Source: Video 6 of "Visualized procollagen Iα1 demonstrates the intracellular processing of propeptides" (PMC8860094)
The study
The authors put two fluorescent tags into the human type I procollagen α1 chain and film living cultured cells to follow where the parts of the molecule go. They compare fibroblasts with hepatic stellate cells, the collagen-producing cells involved in liver fibrosis.

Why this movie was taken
It shows CFSC-5H cells, a stellate cell clone from a cirrhotic rat liver, known from earlier work to be constitutively activated and to make much collagen. They express the construct Gr-CC: GFP (green) marks the repeating, helix-forming collagen domain and mCherry (red) marks the C-propeptide at the chain's end. Where both overlap, the merged image looks yellow. It is a single merged confocal view (Zeiss LSM780, ×10). At each time point eight images were taken from the bottom to the top of the cells; how these levels map onto the movie frames is not stated, so brightness changes may reflect focal level as well as time. Time interval is not given and no scale bar is visible.

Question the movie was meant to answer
How are the two tags distributed at different heights in these cells over time?

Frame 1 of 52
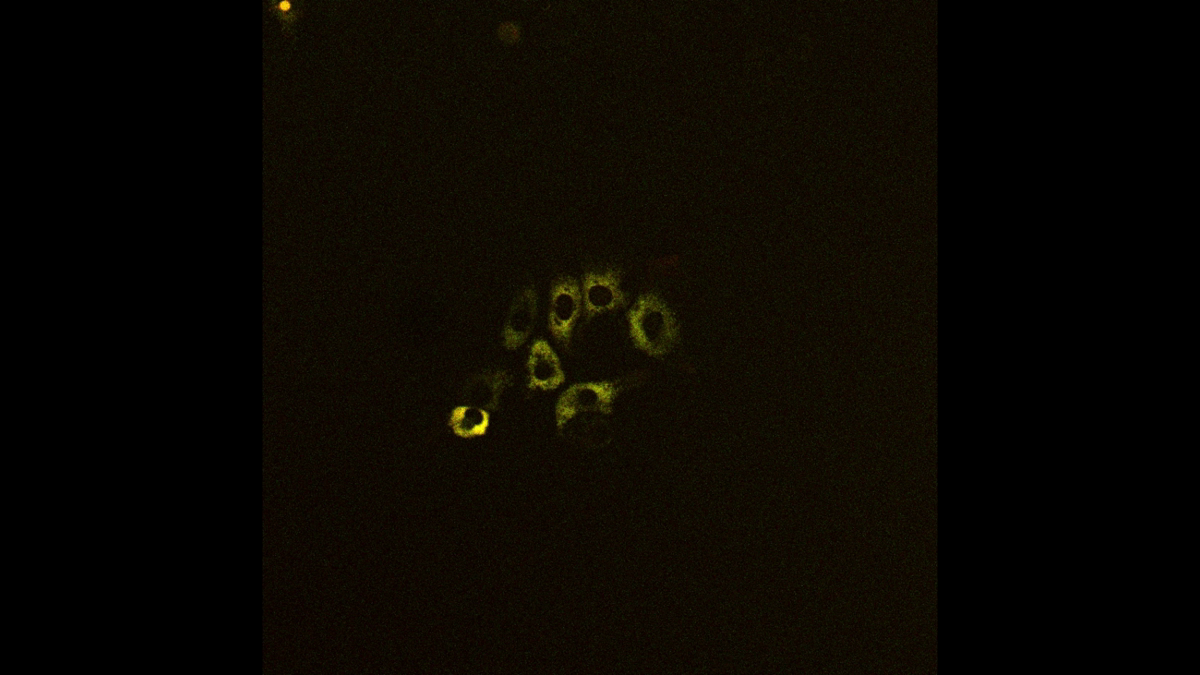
These activated stellate cells are making tagged procollagen, and most of it sits in the cytoplasm around the nucleus. From other work, proα1(I) chains enter the rough ER as they are translated. Their C-propeptides bring three chains together, the triple helix then zips up from that end, and the trimer travels through the Golgi to be secreted. C-proteinases such as BMP1 normally remove the C-propeptide around or after secretion, letting collagen assemble into fibrils. Because GFP marks the helical domain and mCherry the C-propeptide of the same chain, overlap is what uncleaved procollagen would give, while separation would suggest that the two parts have parted and follow different routes.

Here the two tags largely overlap in a small cluster of cells, as a grainy, reticular signal that surrounds dark nuclei and fades toward the edges, probably mostly ER. Overlap at ×10 cannot prove that individual chains are intact. Expression varies: some neighbours are barely visible, while one compact, rounded cell is packed with both tags, perhaps through overexpression, retention or stress. Very faint mCherry-leaning patches lie beside a few cells; they could be C-propeptide-rich material or cell parts at another focal level. No extracellular collagen fibrils are evident at this level.

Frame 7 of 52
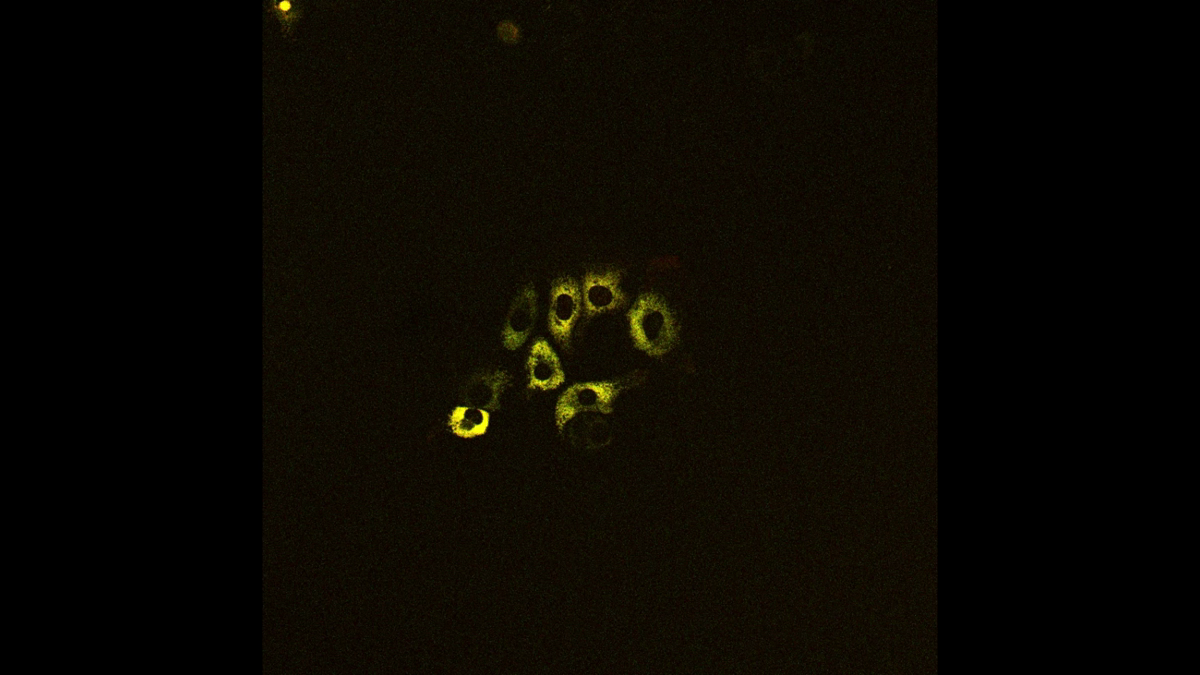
The cells hold their procollagen in the same perinuclear store, with no visible release or redistribution. Every attached cell brightens about 1.7-fold and sharpens in a single step right after the first frame, both tags together, while outlines and nuclei keep their places. A shared jump like that is better explained by a new focal level than by a burst of synthesis. The frames after the jump repeat one image, so their steadiness says nothing about slow traffic. At this level the cytoplasm resolves into a mesh with small dark gaps around clear nuclei, which fits rough ER, probably with unlabelled organelles between.

The balance of tags differs between cells. The dim elongated cell leans toward GFP at one end, whereas the two upper neighbours carry relatively more mCherry. C-propeptide loss could cause this, but so could slower mCherry maturation in young chains. The faint patches recur in place, so they are not noise, but they are of two kinds. The lower cell's process carries both tags and leans only mildly toward mCherry. The patch beside the right-hand cells is almost pure mCherry. In another film of these cells from the same study, mCherry-only areas have the spread outline of whole flat cells, so this patch may be part of a neighbour and not secreted C-propeptide. The packed, rounded cell is now too bright to judge its tag ratio.

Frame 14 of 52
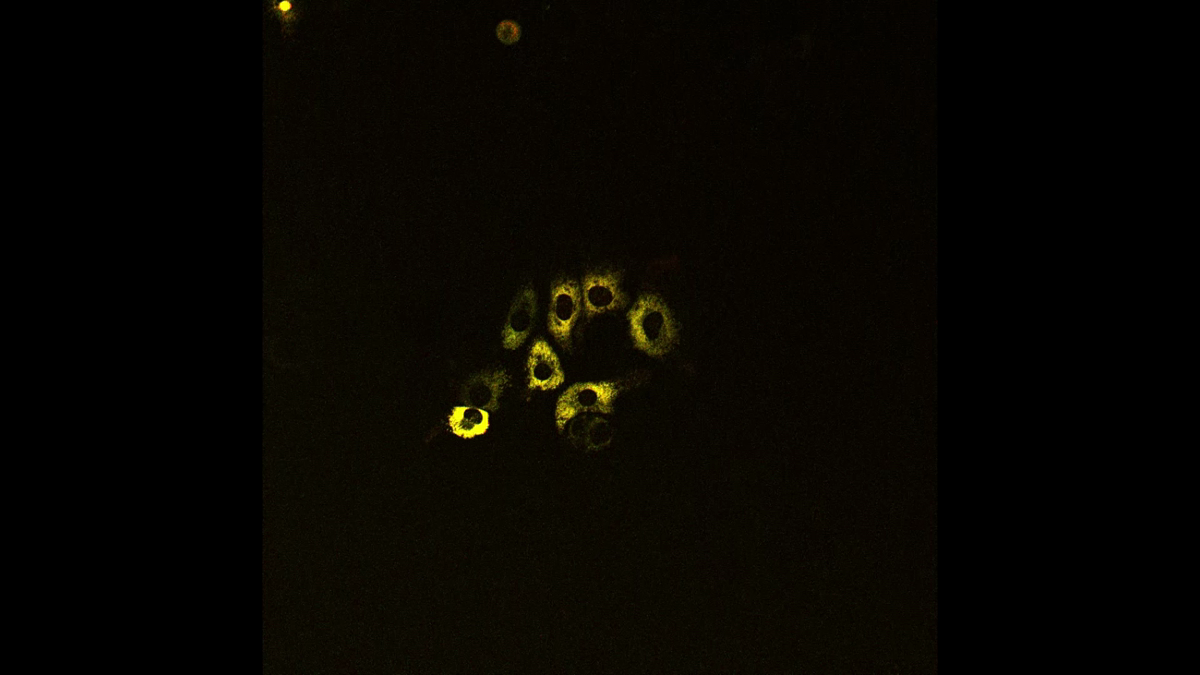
The cells keep procollagen in the same perinuclear mesh, with both tags overlapping and nuclei and outlines in place, so no secretion or transport step is visible. Two abrupt steps occur, separated by repeats of one image. At the first, the attached cells brighten again, by roughly 15–35%, and at the second they dim slightly. The isolated round cell brightens at both steps, about doubling, and gains a sharper rim. The dim neighbour tucked under the lower cell also resolves into two dark, round areas with thin labelled rims, perhaps two nuclei or vacuoles.

Attached cells that peak while a rounder cell is still brightening fit a focal level rising through cells of different height. Bleaching would brighten neither. The nearly pure mCherry patch beside the right-hand cells loses about a third of its signal at the second step, more than the mesh does, so it probably lies low and thin. The margins are not all alike, though: a slender, mildly mCherry-leaning process beside the packed cell becomes clearer over the same steps.

All the attached cells shift slightly toward mCherry at the first step. Because they do so together, this is weak evidence for a changed tag ratio. The two upper cells remain the most mCherry-rich, so that difference between cells looks real.

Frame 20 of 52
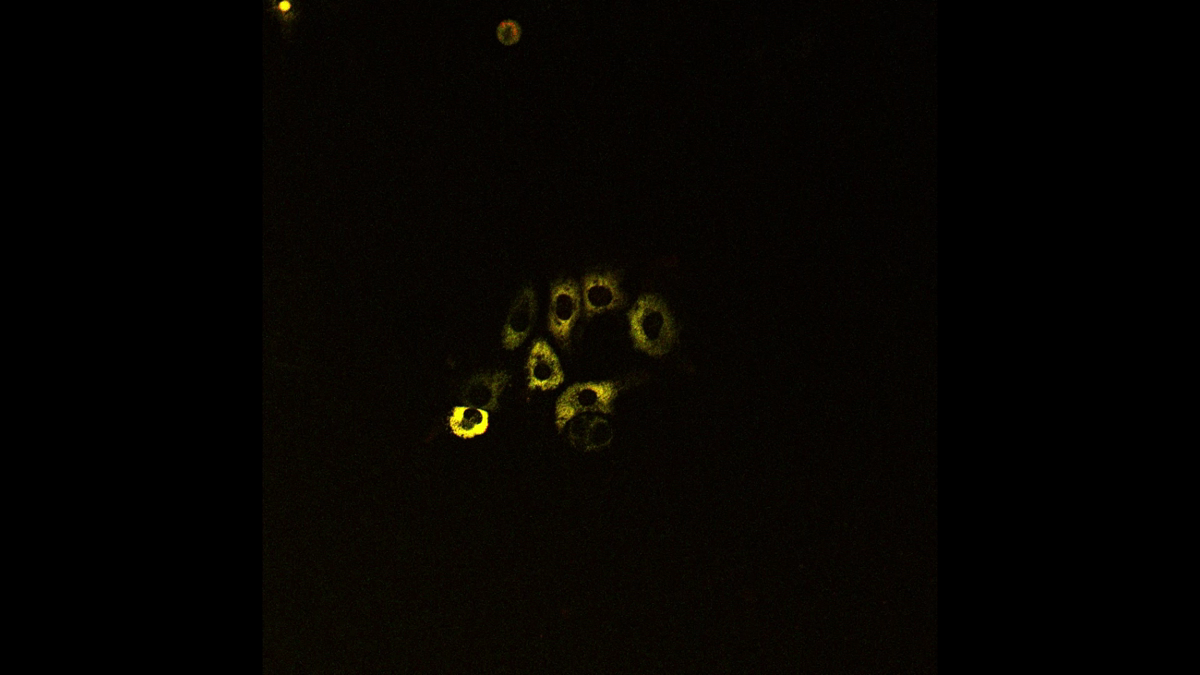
The cells still hold procollagen around their nuclei, and nothing shows it being secreted or moved. Most of the interval repeats one image, so the change comes in one late step. There the attached cells dim by about 15–30%, while nuclei and outlines keep their places and the tags keep overlapping. The isolated round cell instead brightens by about 15%, and mCherry-rich material begins to gather along one side of its rim. Secretion would be unlikely to happen in every attached cell at once, and neither bleaching nor lower detection would brighten the round cell, so another rise in focal level is the best reading. The two round areas in the lower cell's dim neighbour also keep crisp rims while the cell above them fades.

The mCherry-leaning patch beside the right-hand cells and the lower cell's process lose about 30% in the same step. That is nearly what the cell bodies lose, so this step adds little to the idea that the material lies low, and both remain detectable. The perinuclear mesh persists, as expected for ER filling the thicker cell body. In the dim elongated cell, the GFP-leaning end outlasts the rest, so that end is probably thicker or fuller.

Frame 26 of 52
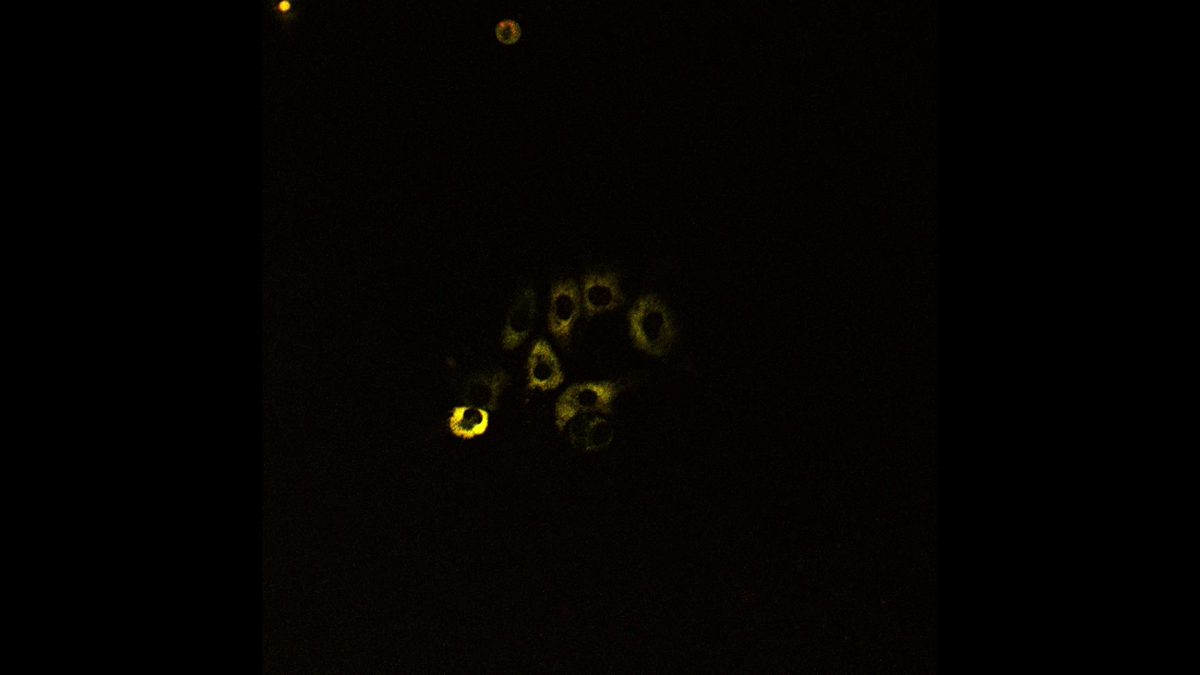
The cells keep their procollagen around the nuclei, with both tags still overlapping and no sign of export. Again one image is repeated until a late step, when the attached cells dim together by 35–40% and their mesh softens, while nuclei and outlines stay put. The isolated round cell does not fade with them. It holds its peak brightness, mostly in its rim, with mCherry-rich spots along one edge, which again fits a higher focal level better than secretion, uniform bleaching or lower detection.

The dimming brings the packed cell partly out of saturation. Its thick cytoplasm still carries both tags, now with a slightly mCherry-leaning margin around a clear nuclear area. That could mean C-propeptide-rich material near its edge, but residual saturation inside could produce the same contrast.

All the cells, including the round one, have by now moved a little toward mCherry since the first frames. A shift shared by every cell is better explained by GFP bleaching during the scans or by the two colours focusing at different heights than by C-propeptide separation. Differences between cells survive it: the two upper neighbours remain mCherry-rich and the dim elongated cell relatively GFP-leaning. These biases therefore probably belong to the cells, although cleavage and tag maturation remain indistinguishable.

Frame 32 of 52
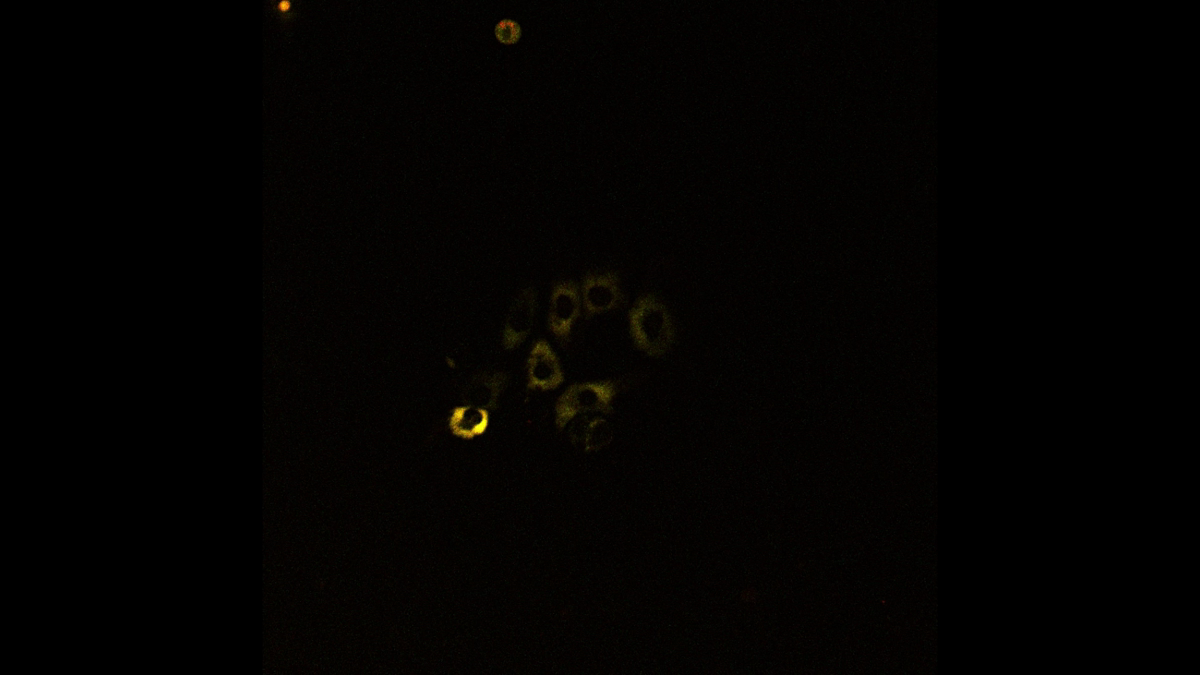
The cells keep procollagen around their nuclei with both tags overlapping, and still show no export. After repeats of one image, the attached cells dim together by nearly 40% in a late step without moving. The isolated round cell holds its signal, and a small labelled body beside the dim left-hand cell sharpens, so a higher focal level remains the best reading. The lower cell's nuclear edge softens, as expected near the top of a flattened cell. Its neighbour's rims also dim but fade less than the lower cell does, and the shared wall between the two round areas now stands out most.

A compact, nearly GFP-free mCherry speck becomes distinct in the gap between the packed and lower cells. Outside any labelled cytoplasm and in focus here, it could be C-propeptide on shed material or simply autofluorescent debris.

The packed cell emerges further from saturation and leans toward mCherry on every side, slightly less on its brightest. This weakens the earlier idea of a C-propeptide-rich edge. It also says little about this cell in particular, because the neighbours have drifted the same way. Older chains with fully matured mCherry, or GFP quenching in acidic compartments, could add to the lean but cannot be tested here.

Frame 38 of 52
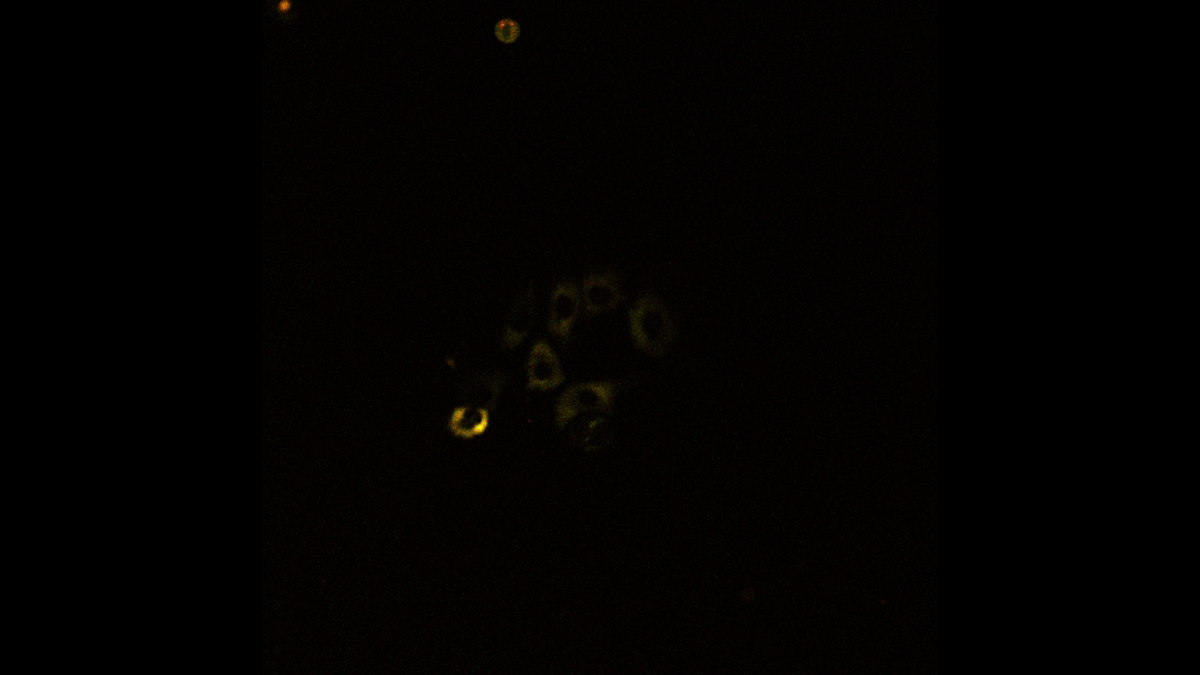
The cells still keep procollagen around their nuclei with both tags overlapping, and nothing shows export. After repeats of one image, the attached cells dim by a further third or more and their nuclear edges blur, all in place. The isolated round cell loses only about a tenth, so focus is probably now near the tops of the flattened cells, though bleaching may add to the loss.

The clearest tag separation within a cell is in that round cell, where two compact mCherry-rich spots near one edge stand out sharply against cytoplasm carrying both tags. They could be vesicles holding cleaved C-propeptide, or lysosome-like compartments where acid quenches GFP while mCherry persists, as in mCherry–GFP reporters of lysosomal delivery (PMC6961211). Because the cell is rounded and apart, degradation is plausible and may not represent the attached cells. The small body beside the dim left-hand cell also turns mCherry-leaning, and the mCherry speck between the packed and lower cells persists.

These spots weaken the idea that C-propeptide-rich material lies only near the dish. In the lower cell's neighbour, the rims break into a short, relatively GFP-rich streak and scattered faint specks, too faint to interpret.

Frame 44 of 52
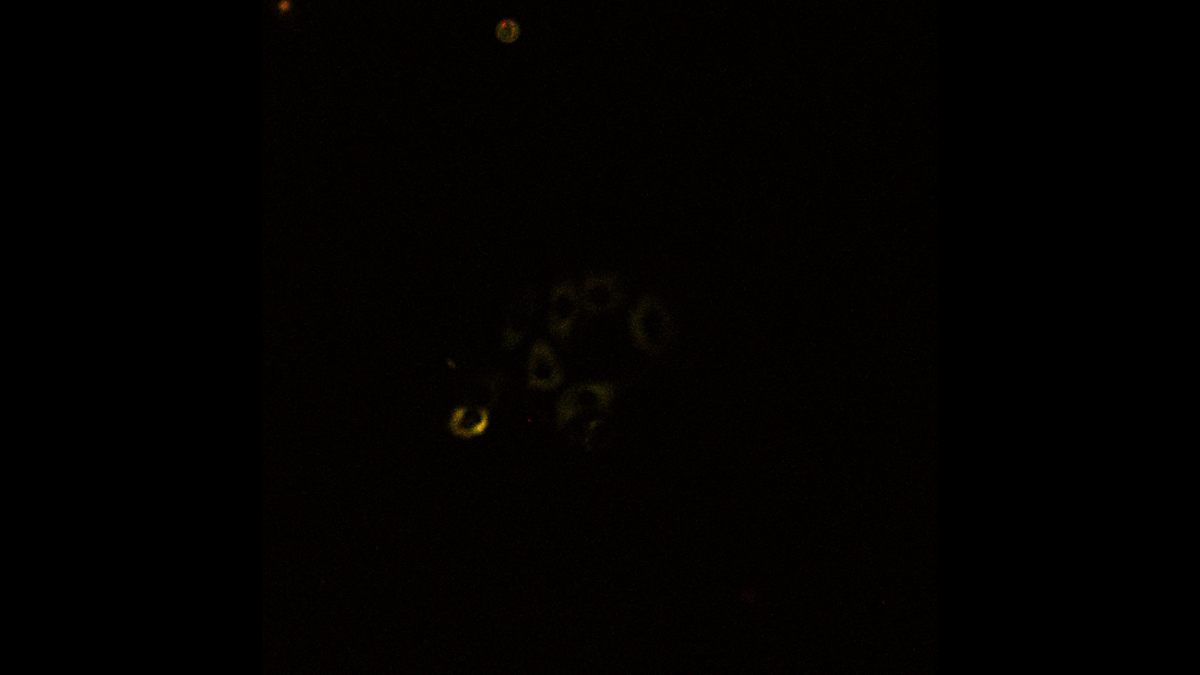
The cells still hold procollagen around their nuclei with both tags overlapping, and no export shows. After repeats of one image, the attached cells dim by about a third without moving, leaving soft rings around poorly defined nuclei. The isolated round cell keeps most of its signal, so focus has probably risen to or past the tops of the flattened cells, though bleaching may contribute. In the dim elongated cell, only the relatively GFP-rich end remains clear, supporting the idea that this end is thicker or fuller.

The packed cell loses about a third as well but starts from far more signal, so its cytoplasm still forms an open ring. Free of saturation, the ring leans toward mCherry on every side with only small differences between sides, so no C-propeptide-rich edge stands out.

In the round cell, one mCherry-rich spot stays prominent while the other weakens, which suits compact compartments at slightly different heights, though movement or turnover is possible. The mCherry speck between the packed and lower cells is now at its clearest, as expected for something lying above the flat cytoplasm. The small body beside the dim left-hand cell looks more balanced again, so its earlier mCherry shift is poor evidence for C-propeptide separation.

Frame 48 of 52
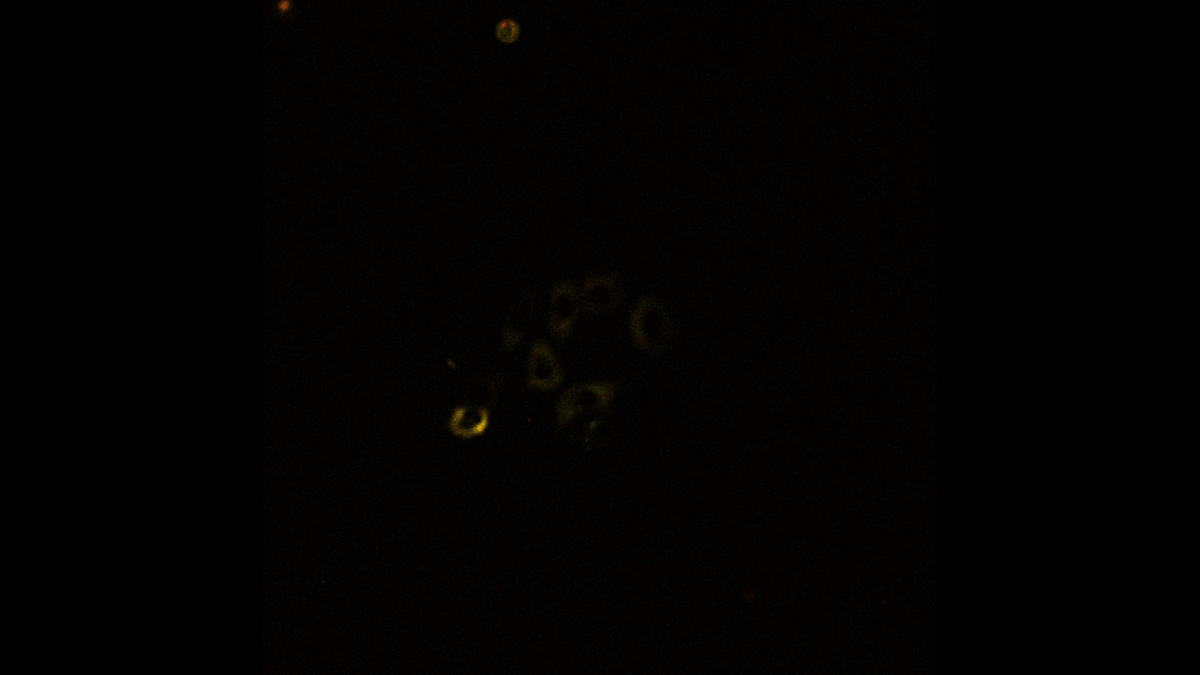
The cells show their procollagen in the same soft perinuclear rings, both tags still overlapping, but this interval reports nothing new about them. These frames repeat a single image, down to its background grain, so the steadiness is not a response of the cells and cannot count against bleaching, secretion or transport.

The same holds for the earlier level stretches: each was one image held for several frames, and every change came at a switch between images. This fits a stack of focal levels better than a film through time, with each level seen once. On that reading the fading mostly describes the height of the cells, not the fate of their collagen. The stronger argument against bleaching as the main cause is that the isolated round cell brightened while the attached cells were dimming.

The round cell's mCherry-rich spot and the speck between the packed and lower cells are likewise seen in one image here, so whether they are settled bodies or moving carriers is unknown. The dim elongated cell's relatively GFP-rich end and the two upper neighbours' mCherry bias remain visible at this level, so the differences between cells outlast the dimming.

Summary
These activated stellate cells hold tagged procollagen in a cytoplasmic store around their nuclei, probably mostly rough ER. From other work, chains enter the ER during translation, trimerise through their C-propeptides, fold and leave through the Golgi; C-propeptide removal then permits fibril assembly (PMC8971496). Here the helical-domain GFP and C-propeptide mCherry largely overlap throughout, as uncleaved chains would, although ×10 overlap cannot prove that chains are intact.

The movie contains only nine distinct images: frame 1, then eight stills each held for six frames (2–7, 8–13 and so on to 44–49), before it goes black at frame 50. The attached cells brighten to a peak at frames 8–13, then dim in place at each later switch, until only soft rings remain. The isolated round cell peaks later, around frames 26–31. Cells that peak at different images without moving are best explained by a focal level rising through one stack. Bleaching may add to the late losses, but cannot explain the round cell brightening. No secretion, directed transport or extracellular fibrils are visible, and held stills could not show them.

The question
The movie answers the height part only. If image order follows height, both tags share the perinuclear cytoplasm at every level, strongest in the attached cells at lower to middle levels (frames 2–19) and fading toward the cell tops (frames 38–49). All cells also lean gradually more toward mCherry with level, the mCherry/GFP ratio in most attached cells rising from about 0.9–1.0 to 1.2–1.4. Because every cell does so, GFP bleaching during the scans or a focus offset between colours is likelier than C-propeptide separation. mCherry without matching GFP appears in a faint patch beside the right-hand cells at lower levels, in spots in the round cell (frames 20–49), and in a speck between cells (clear from frame 32), so it is not confined to one height. Change over time is not answered: the images probably belong to one time point, and how they map onto the eight stated levels is not given.

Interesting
1. The isolated round cell contains compact mCherry-rich spots, with more than twice as much mCherry as GFP signal (frames 20–49). They could be vesicles of cleaved C-propeptide, or lysosome-like bodies where GFP is quenched while mCherry persists (PMC6961211); other cells send a fraction of their procollagen to lysosomes (PMC6331724). The spots are convincing, their identity is not, and the cell may be unhealthy. LAMP1 labelling, bafilomycin, a viability dye and swapped tags would help.

2. Tag balance differs between neighbours: the upper two cells lean toward mCherry, the dim elongated cell toward GFP, most clearly at one end. The difference survives the drift shared by all cells, so I am fairly confident of it, but not of the cause, which could be chain age, mCherry maturation or cleavage. A cycloheximide chase with ratio imaging, and cleavage-resistant procollagen, would separate these.

3. The patch beside the right-hand cells is almost pure mCherry, whereas the processes of the lower and packed cells carry both tags. It may be C-propeptide on the dish or a flat neighbouring cell; another film of these cells from the study shows mCherry-only areas with whole-cell outlines. Confidence is low because it is faint and autofluorescence is possible. Untransfected controls, a membrane marker, high-resolution imaging near the dish and C-propeptide antibody staining without permeabilisation would test this.

